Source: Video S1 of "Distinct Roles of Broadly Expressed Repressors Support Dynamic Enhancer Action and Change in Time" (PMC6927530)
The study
The authors film reporter transcription in living early Drosophila embryos to ask how two broadly expressed transcription factors, Su(H) and Runt, act on one enhancer of the gene sog (sog_Distal). They compare the normal enhancer with versions whose Su(H) and/or Runt binding sites are altered.

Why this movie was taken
It is one of the early movies of a reporter series, probably the unmutated enhancer; the genotype is inferred from file order and is not printed. Left: projected confocal view of an embryo, in the paper's usual orientation anterior left and dorsal up. Red is Nup-RFP, marking the nuclear periphery; small bright dots are MCP-GFP on MS2 RNA, marking sites of nascent reporter transcription. Right: dot counts (horizontal) against relative dorsal-ventral position (vertical, 0 to 1, ventral low); red curve, smoothed distribution; red dashed line, width at 30% of the curve maximum. Point colours appear to mark position ranges. Labels give nuclear cycle (NC11 first, NC14b last). Scans were about 65-75 s apart, but the interval between movie frames is not stated; no scale bar.

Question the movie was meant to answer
Where along the dorsal-ventral axis, and in how many nuclei, is the reporter transcribed at each stage?

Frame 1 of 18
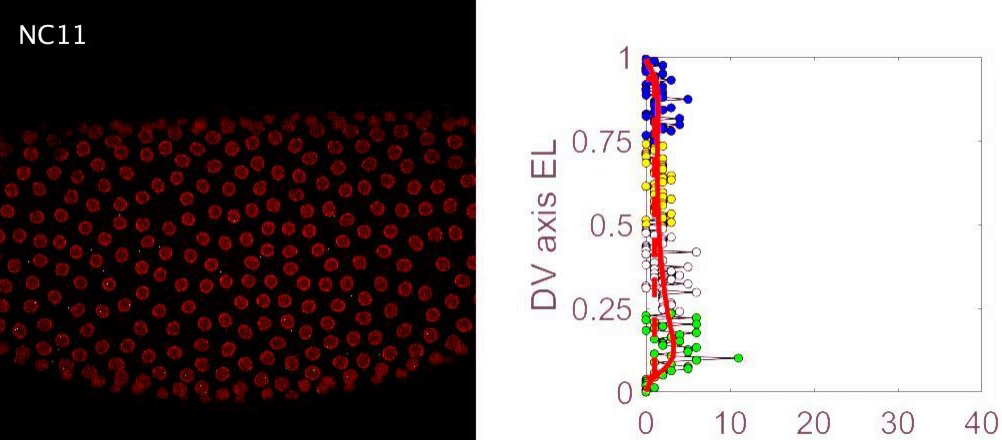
This is a syncytial Drosophila embryo: in NC11 the nuclei share one cytoplasm beneath the surface, and no membranes separate them yet. From other work, maternal Toll signalling drives Dorsal into ventral nuclei in a gradient that fades dorsally. Dorsal, with the broadly present activator Zelda, switches on sog, whose product inhibits BMP signalling, and Snail later shuts sog off in the ventral-most presumptive mesoderm. Su(H) and Runt are not themselves confined to the sog domain, so the experiment asks how their binding to sog_Distal shapes where and when the enhancer fires. MCP-GFP binds the MS2 loops of newly made RNA, so a nuclear dot reports a reporter locus being transcribed.

The nuclei are in interphase, each outlined by an intact Nup-RFP envelope and widely spaced, as expected before three more rounds of division. Transcription is just detectable and weakly biased ventrally: a few nuclei near the ventral side carry dots, and the smoothed count peaks at only about 3, near 0.1 on the axis. That fits early response to high Dorsal, probably before Snail repression is effective. The low counts reaching the dorsal side are less secure, because some dots lie between nuclei and may be background MCP-GFP particles.

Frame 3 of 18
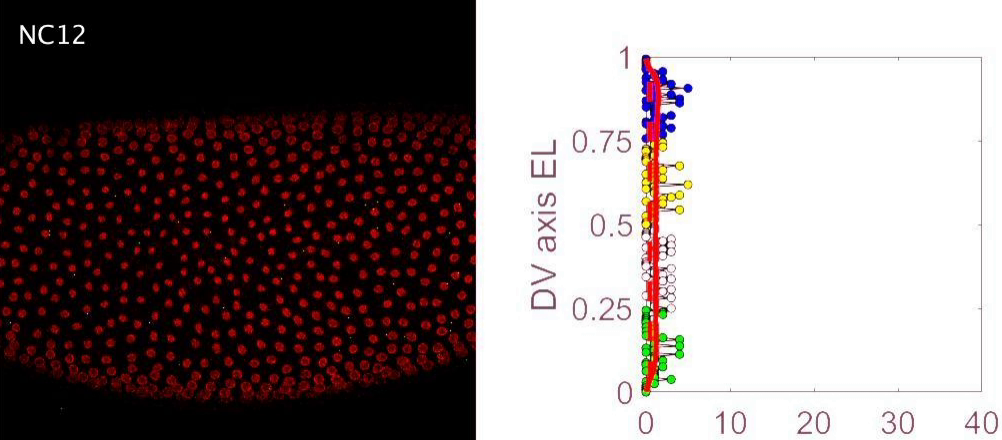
The nuclei have completed the division that ends NC11 and are rebuilding as NC12 daughters, and mitosis has wiped out the weak ventral transcription. Midway through the interval, Nup-RFP lost its crisp rim and filled compact, often elongated bodies, as expected when pore complexes come apart and the envelope opens around the spindle. Now roughly twice as many, smaller nuclei share the same cortex. Rims are clearer in nuclei near the ventral margin and toward the posterior, while those mid-field remain small and solid, so division probably swept across the embryo as a wave.

The ventral peak is gone and counts are flat, near 1 along the whole axis. Chromosome condensation is known to stop initiation and shed nascent transcripts, and these nuclei have probably not restarted. Most remaining dots lie between nuclei, which strengthens the view that the even, low count is MCP-GFP background rather than dorsal sog_Distal activity.

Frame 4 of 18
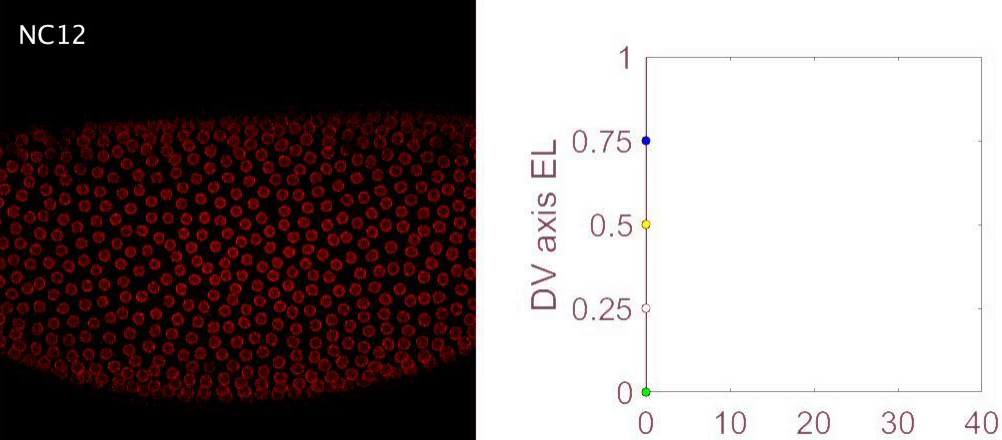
The NC12 daughter nuclei have finished rebuilding and entered interphase; whether they have restarted the reporter cannot be told here. Nup-RFP now marks clear rims around rounder nuclei, well over half again as wide as before, across the whole field, including the mid-field ones that were still small and solid. Pore complexes have therefore returned to the envelopes, and the nuclei are probably swelling as they import protein. The lagging region has nearly caught up, its nuclei only slightly smaller than those toward the ends, consistent with a division wave that has now passed.

No MCP-GFP dots are drawn at all, not even the sparse ones between nuclei, and the plot has only a single zero marker per position range. Other movies in this reporter series show the same empty readout, in places between interphase frames that are actively transcribing, so it is better taken as missing data than as a silent embryo. A real lag is still plausible: nuclei must re-import Dorsal after each mitosis, and polymerase must reach the MS2 sequence before a dot can form.

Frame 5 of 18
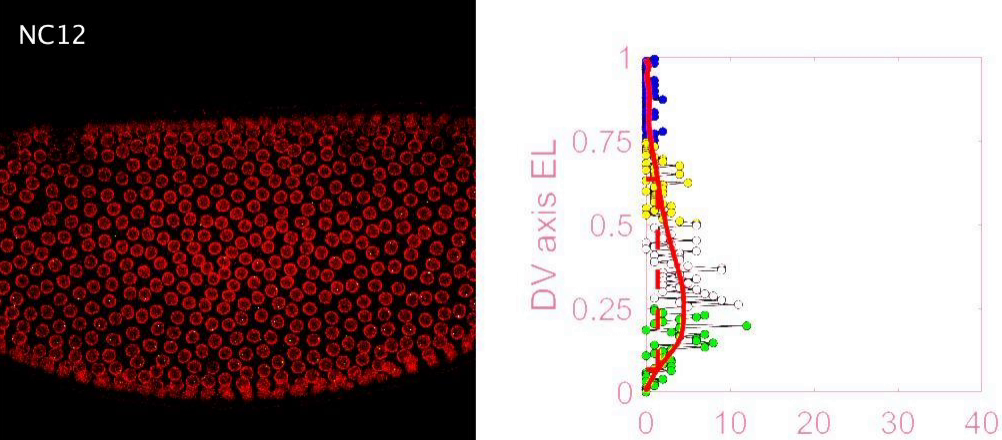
The NC12 nuclei have restarted the reporter since their mitosis, and sog_Distal now fires in a ventrally biased domain. MCP-GFP dots lie within or at the rims of a scattered subset of nuclei in the ventral half, far more often than the dots seen during mitosis did, while dorsal nuclei are nearly all silent. The smoothed count peaks at about 4.5 near 0.2-0.3, and the 30% width runs from roughly 0.07 to 0.64. The nuclei have also widened by about a tenth, consistent with continued nuclear import; the brighter Nup-RFP is not evidence for it, because this whole frame, plot lettering included, is displayed brighter. Dorsal has probably reaccumulated enough for loci to fire, with Zelda helping at moderate Dorsal levels; mutating Zelda sites in this enhancer narrows its pattern (PMC7417190).

Neighbouring nuclei at the same level differ, with roughly a third firing within the core of the domain, so activation is still probabilistic or staggered, perhaps because promoters start at different times after mitosis. The gradual dorsal decline fits a fading activator. The drop at the ventral-most edge could be early Snail repression, but the embryo's curvature hides nuclei there, so the frame cannot separate the two.

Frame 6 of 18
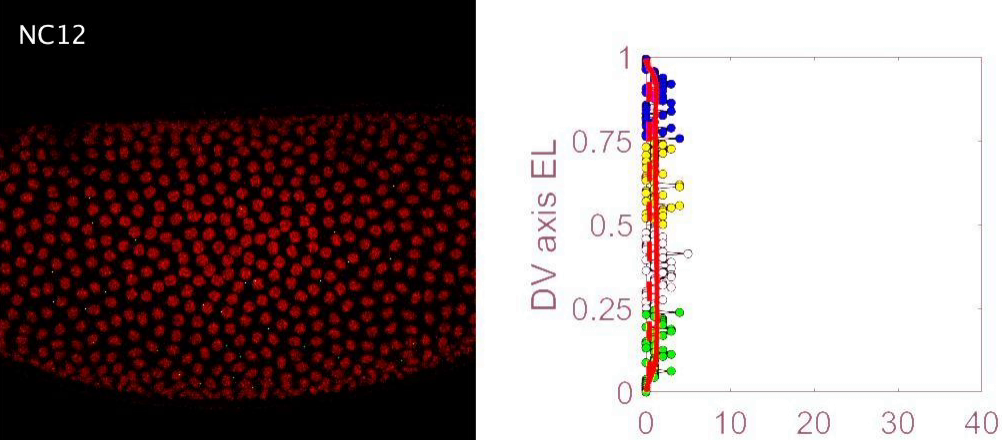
The NC12 nuclei have entered mitosis, which has cut off sog_Distal transcription before the ventral domain could fill in. Nup-RFP has lost its crisp rims and now fills compact bodies, as expected when pore complexes disassemble and nucleoporins spread through the spindle region. Nuclear number and spacing are almost unchanged, so chromosomes have probably not yet separated into daughters. Nuclei toward the posterior look smaller and more elongated than the larger, rounder mid-field ones, suggesting that they lead and that a mitotic wave is crossing the cortex again.

The ventral peak of about 4.5 has collapsed to a flat count near 1, and most remaining dots lie between nuclei. This matches the NC11 division, strengthening the view that the flat count is mainly MCP-GFP background. The loss even where Dorsal should be high points to chromosome condensation halting transcription, rather than local repression. Short early cycles probably limit how many loci fire before mitosis resets them.

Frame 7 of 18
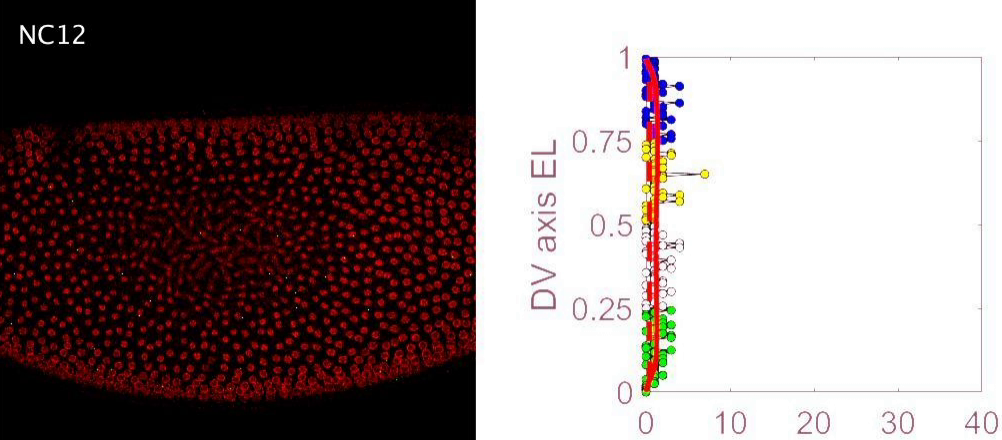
The nuclei are finishing the division that ends NC12, and the wave has nearly closed on its last sector. Toward both ends of the field and along both margins, chromosomes have separated, leaving about twice as many smaller nuclei. Those toward the ventral margin already have Nup-RFP rims, so pore complexes are returning to daughter envelopes. In a mid-field patch, Nup-RFP is still dim and drawn into elongated, paired bodies, as expected in anaphase or telophase with nucleoporins dispersed around spindles. Ends and margins therefore lead and the middle lags, as in the previous division; daughters on the posterior side look the largest and furthest along. In other work, such waves reflect Cdk1 activation spreading through the shared cytoplasm. Although the label still reads NC12, most nuclei are already NC13 daughters.

The daughters have not visibly restarted sog_Distal: the smoothed count stays near 1 along the axis, and many dots lie between nuclei. Silence in both lagging and rebuilt regions suggests that resumption requires more than envelope reassembly, probably Dorsal re-import and time for elongation.

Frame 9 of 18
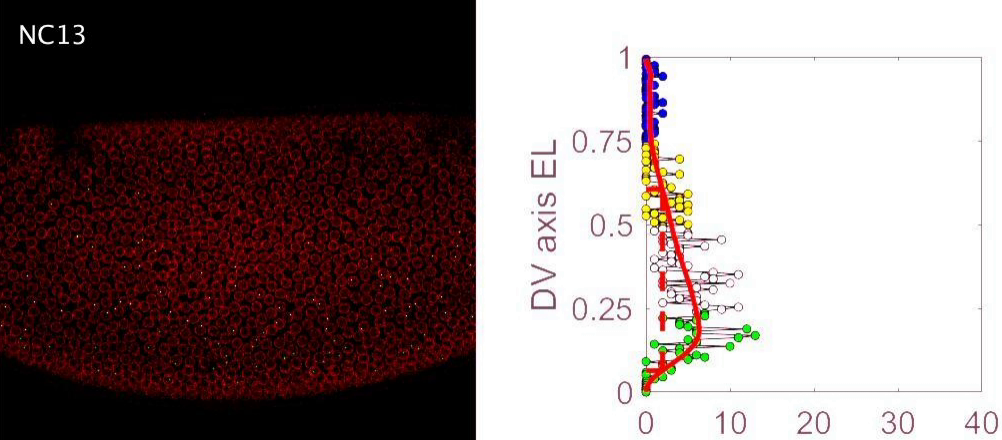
The nuclei have completed the NC12 division and, as NC13 daughters, have restarted sog_Distal in a ventrally biased domain. The lagging mid-field patch has caught up: large, closely packed nuclei now carry thin Nup-RFP rims everywhere, so envelopes have closed and nuclei have swollen. Transcription resumed first in a weak ventral domain, peaking at about 3 near 0.1, then strengthened and extended dorsally to a peak of about 6.5 near 0.18. That order fits high-Dorsal nuclei crossing the activation threshold sooner, although promoter timing could contribute.

The 30% width, roughly 0.06 to 0.61, nearly matches NC12, so the domain's limits have been re-established rather than broadened. Because nuclei have doubled, the higher peak need not mean that a larger fraction is firing. Many nuclei within the domain remain silent, while dorsal counts have sunk close to zero. That dorsal fall probably means fewer background spots pass detection once brighter reporter dots are present. Counts at the extreme ventral edge dipped by about the same amount, so they give no sign yet of Snail repression there.

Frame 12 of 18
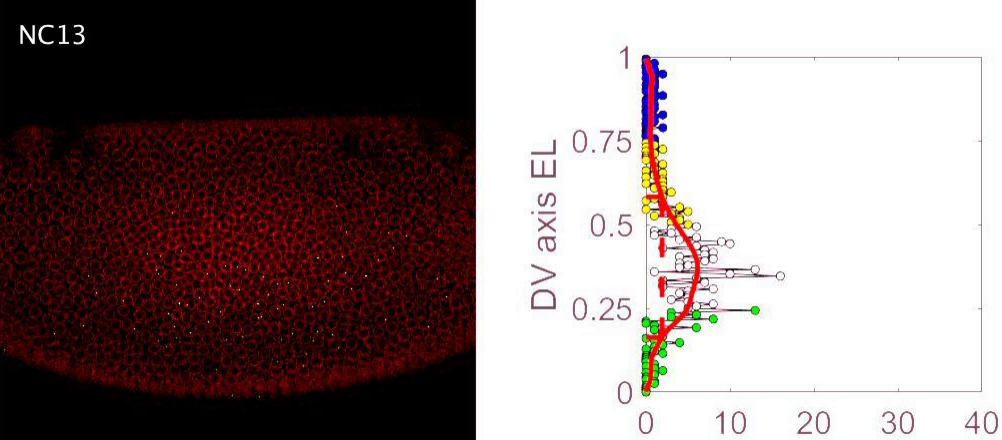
The NC13 nuclei drove sog_Distal to its strongest activity so far, then lost transcription from the ends of the field and the ventral side while mid-field lateral nuclei kept firing, turning a ventrally peaked domain into a more lateral one. The smoothed count rose to about 12 as nuclei near 0.35 joined those near 0.2, then fell through about 10 to 6. The ventral 30% limit moved from about 0.09 through 0.10 to 0.16, while the dorsal limit stayed near 0.58, so activator reach changed little. The limit's slight earlier shift, from 0.06 to 0.09, came with rising ventral counts, because the cutoff climbed with the peak; real ventral loss began only after the peak, when counts near 0.1 fell by about 40% and those near 0.35 by about 15%.

That imbalance is compatible with Snail, which is known to repress this reporter ventrally (PMC7417190), but approaching mitosis is at least as good an explanation for the later loss. In the last step, dots toward both ends dropped by well over half, yet the middle fifth of the field lost only a few. The ends and the ventral margin, where Nup-RFP now looks hazier and less rim-like, are where earlier divisions began, so loci there are probably shutting down as chromosomes prepare to condense, before most envelopes visibly open.

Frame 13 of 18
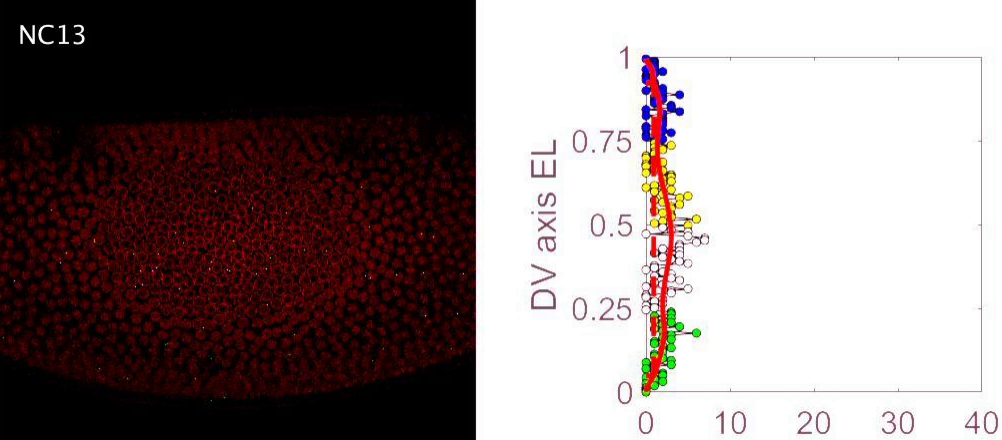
The nuclei are entering the mitosis that ends NC13, and sog_Distal transcription is collapsing as they do. Near both ends and along the margins, Nup-RFP rims have given way to compact, filled bodies separated by wide gaps, as pore complexes disassemble. These nuclei have not doubled, so daughters have probably not separated. A mid-field island still has crisp rims, so the wave again runs from ends and margins inward.

The smoothed peak has halved from about 6 to 3 and moved dorsally, from near 0.35 to 0.47. That residue lies where the late-dividing island overlaps the sog domain, so the shift probably reflects mitotic timing rather than new patterning. This supports the earlier caution that mitosis contributed to the latest ventral loss; the earlier retreat could still be Snail's. Dorsal counts have risen slightly, with many dots outside nuclei, which again suggests MCP-GFP background. The 30% width, now spanning most of the axis, therefore no longer measures the domain.

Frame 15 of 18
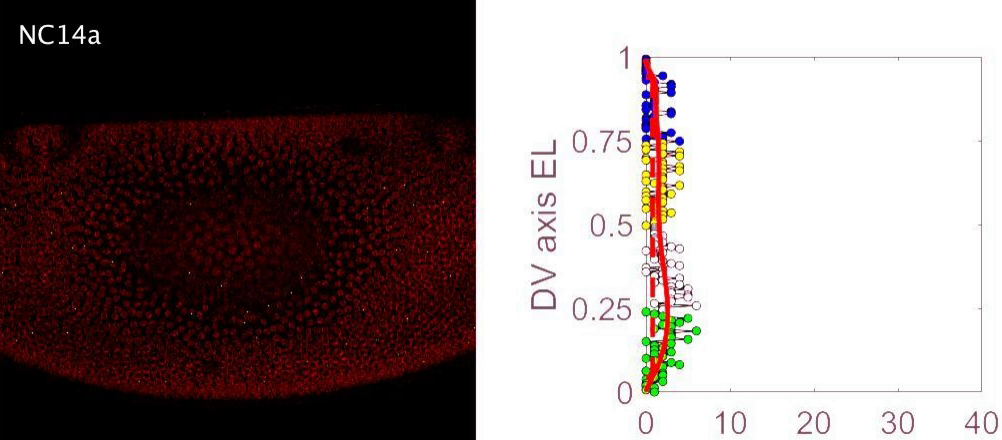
The nuclei are making their last synchronous division, and the wave has nearly closed on the mid-field. The late island lost its crisp Nup-RFP rims and became compact, filled bodies. Around it, a dark ring where Nup-RFP is dim and dispersed, probably anaphase or telophase, has moved inward. Outside the ring, small, closely packed daughters are rebuilding, with rims clearest near the ventral margin and toward the ends. The dim central nuclei still look undivided, so the NC14a label runs ahead of them.

As the island entered mitosis, its residual peak near 0.47 disappeared and counts flattened to about 1-2, supporting mitotic timing rather than patterning as its cause. A slight peak of 2-3 has since appeared near 0.25, possibly the first sog_Distal restart in daughters that finished early and should have moderate to high Dorsal. This is tentative: it barely exceeds background, and several MCP-GFP dots lie between nuclei or in the dark ring.

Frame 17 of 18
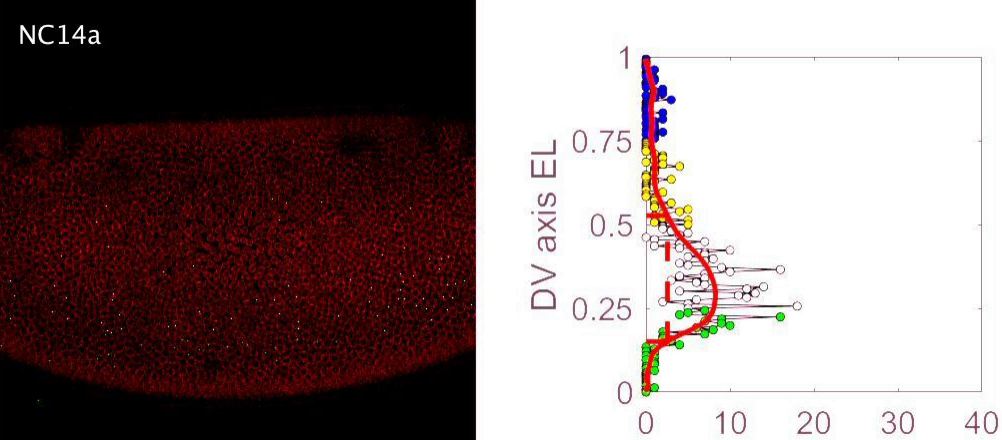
The nuclei have finished their last synchronous division and, early in NC14, sog_Distal fires in a lateral stripe rather than a ventral cap. The mid-field nuclei first became small, separate bodies with faint Nup-RFP rims, then closely packed, rimmed daughters, so the wave has closed. The smoothed count held near 3 while they rebuilt, then jumped to about 8 near 0.3, which makes the earlier tentative restart more believable. Restart began at the posterior: while mid-field nuclei were still small, about half of the bright dots lay in the posterior fifth of the field, nearly all at lateral levels, among rimmed daughters that had divided early. Only afterwards did dots spread along the stripe to the anterior. Restart time therefore probably depends partly on when a nucleus left mitosis, although the anterior end also divided early and did not light up first.

The ventral nuclei stay almost silent below about 0.13, although they divided early and have envelopes. Neither mitosis nor a late restart readily explains this, so it is better evidence for Snail repression than the NC13 retreat; Snail has probably accumulated enough to block reactivation. Curvature still limits the view at the extreme edge. The 30% width has narrowed to roughly 0.15-0.53, mainly from the ventral side; the small dorsal loss may reflect late-dividing lateral nuclei that have not yet restarted.

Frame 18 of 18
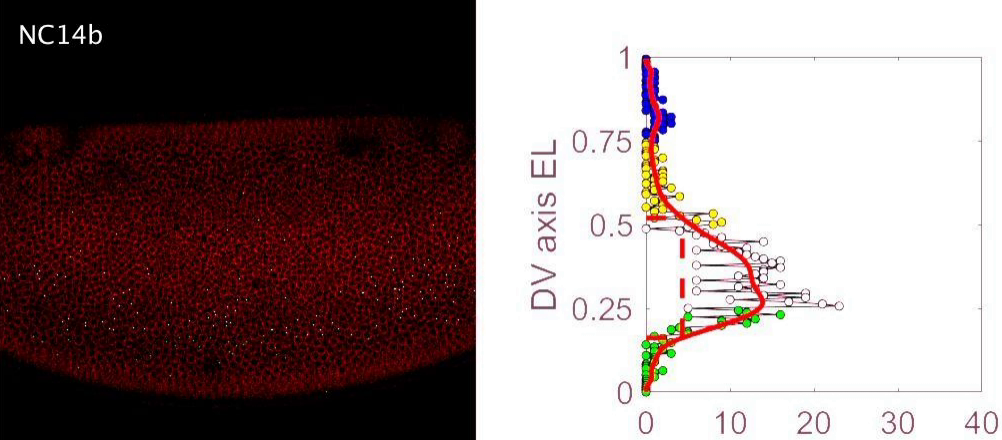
In NC14b, nuclei fill in the lateral sog_Distal stripe without widening it. The smoothed count rises from about 8 to 14 near 0.27, with a shoulder of 12-13 near 0.38, while the 30% limits barely move, at about 0.16 and 0.52. Nup-RFP rims are clear across the field and no division has intervened, so a larger fraction of nuclei is firing. Loci probably restarted at different times, and the longer NC14 interphase lets late ones join in.

Ventral nuclei still make almost no MCP-GFP dots despite intact envelopes, strengthening the case for sustained Snail repression over delayed restart. Counts climb steeply from this border but decline more gradually dorsally, as expected for sharp repression meeting a fading activator.

My suggestion that late lateral nuclei explained the dorsal loss now looks weaker: they have rims, yet the limit remains below NC13's 0.58. Fading Dorsal or broad repression could hold it there; separating Su(H) from Runt needs the binding-site mutants.

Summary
Maternal Toll signalling is known to load Dorsal into ventral nuclei, where it activates sog with Zelda's help, while Snail represses sog, and this reporter, most ventrally (PMC7417190). In this syncytial embryo, the reporter's activity was rebuilt each nuclear cycle, as MCP-GFP dots showed. The frame interval is unstated, so I give times as cycles and frames. Transcription was barely detectable and weakly ventral in NC11 (frame 1), broader in NC12 (frame 5), and strongest so far in NC13 (frames 9-12, smoothed peak about 12). Each mitosis erased this activity (frames 3, 6-7, 13-15), as expected when chromosomes condense; the empty readout of frame 4 is probably missing data. Activity was next seen once Nup-RFP rims had re-formed, probably after nuclei had re-imported Dorsal and polymerase had reached the MS2 sequence. Late in NC13 the ends of the field and the ventral side fell silent while mid-field nuclei kept firing (frame 12). NC14 activity restarted in lateral nuclei near the posterior end (frame 16) and became a lateral stripe (frame 17), which filled in without widening by NC14b (frame 18, peak about 14). Ventral nuclei stayed nearly silent, probably through Snail.

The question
The movie answers "where" fairly clearly and "how many" only partly. Activity is weakly ventral in NC11 (frame 1), spans about 0.07-0.64 in NC12 (frame 5) and 0.06-0.61 in NC13 (frame 9), then occupies a lateral stripe at 0.16-0.52 in NC14b (frame 18). Smoothed peaks are about 3, 4.5, 6.5 rising to 12, and 14 on the plotted count axis. These are not total active nuclei or fractions: nuclei double each cycle, some dots lie outside nuclei, and curvature hides the ventral-most region. Counting bright dots against nuclei at 0.2-0.4, and assuming a full doubling into NC14, roughly 40% fire in NC12 (frame 5), just under half at the NC13 maximum (frame 10), and about a quarter in NC14b (frame 18). The rising NC14 peak therefore reflects more nuclei, not a higher fraction than in NC13; these fractions depend on dot detection. Mitotic frames (such as 13) do not measure the domain. Su(H) and Runt's roles cannot be judged without the binding-site mutants.

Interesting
First, transcription partly followed the mitotic wave. Mitosis repeatedly began near the ends and margins and finished mid-field. Late in NC13, dots disappeared from the ends before the middle (frame 12), the late island kept a peak near 0.47 (frame 13), and NC14 restart began at the early-dividing posterior end (frame 16), though not equally at the anterior. A Cdk1 wave could make transcription time depend on position. I am confident of the pattern, less of the cause. Test: image a Cdk1 sensor and align each nucleus's dots to its own mitosis.

Second, the ventral border moved from about 0.09 to 0.16 after the NC13 peak and persisted in NC14. Early mitosis of ventral nuclei could explain much of the NC13 shift, but not the NC14 silence of nuclei that had already rebuilt, so Snail is the likelier cause there. Test: film the reporter in snail mutants or with its Snail sites mutated, alongside live Snail.

Third, the dorsal limit receded from about 0.64 to 0.52 between NC12 and NC14b. Falling activator reach or growing repression could cause this. I am unsure, because the 30% cutoff moves with the peak and sat near background when peaks were low. Test: count active fractions per nucleus with background removed, alongside live Dorsal.

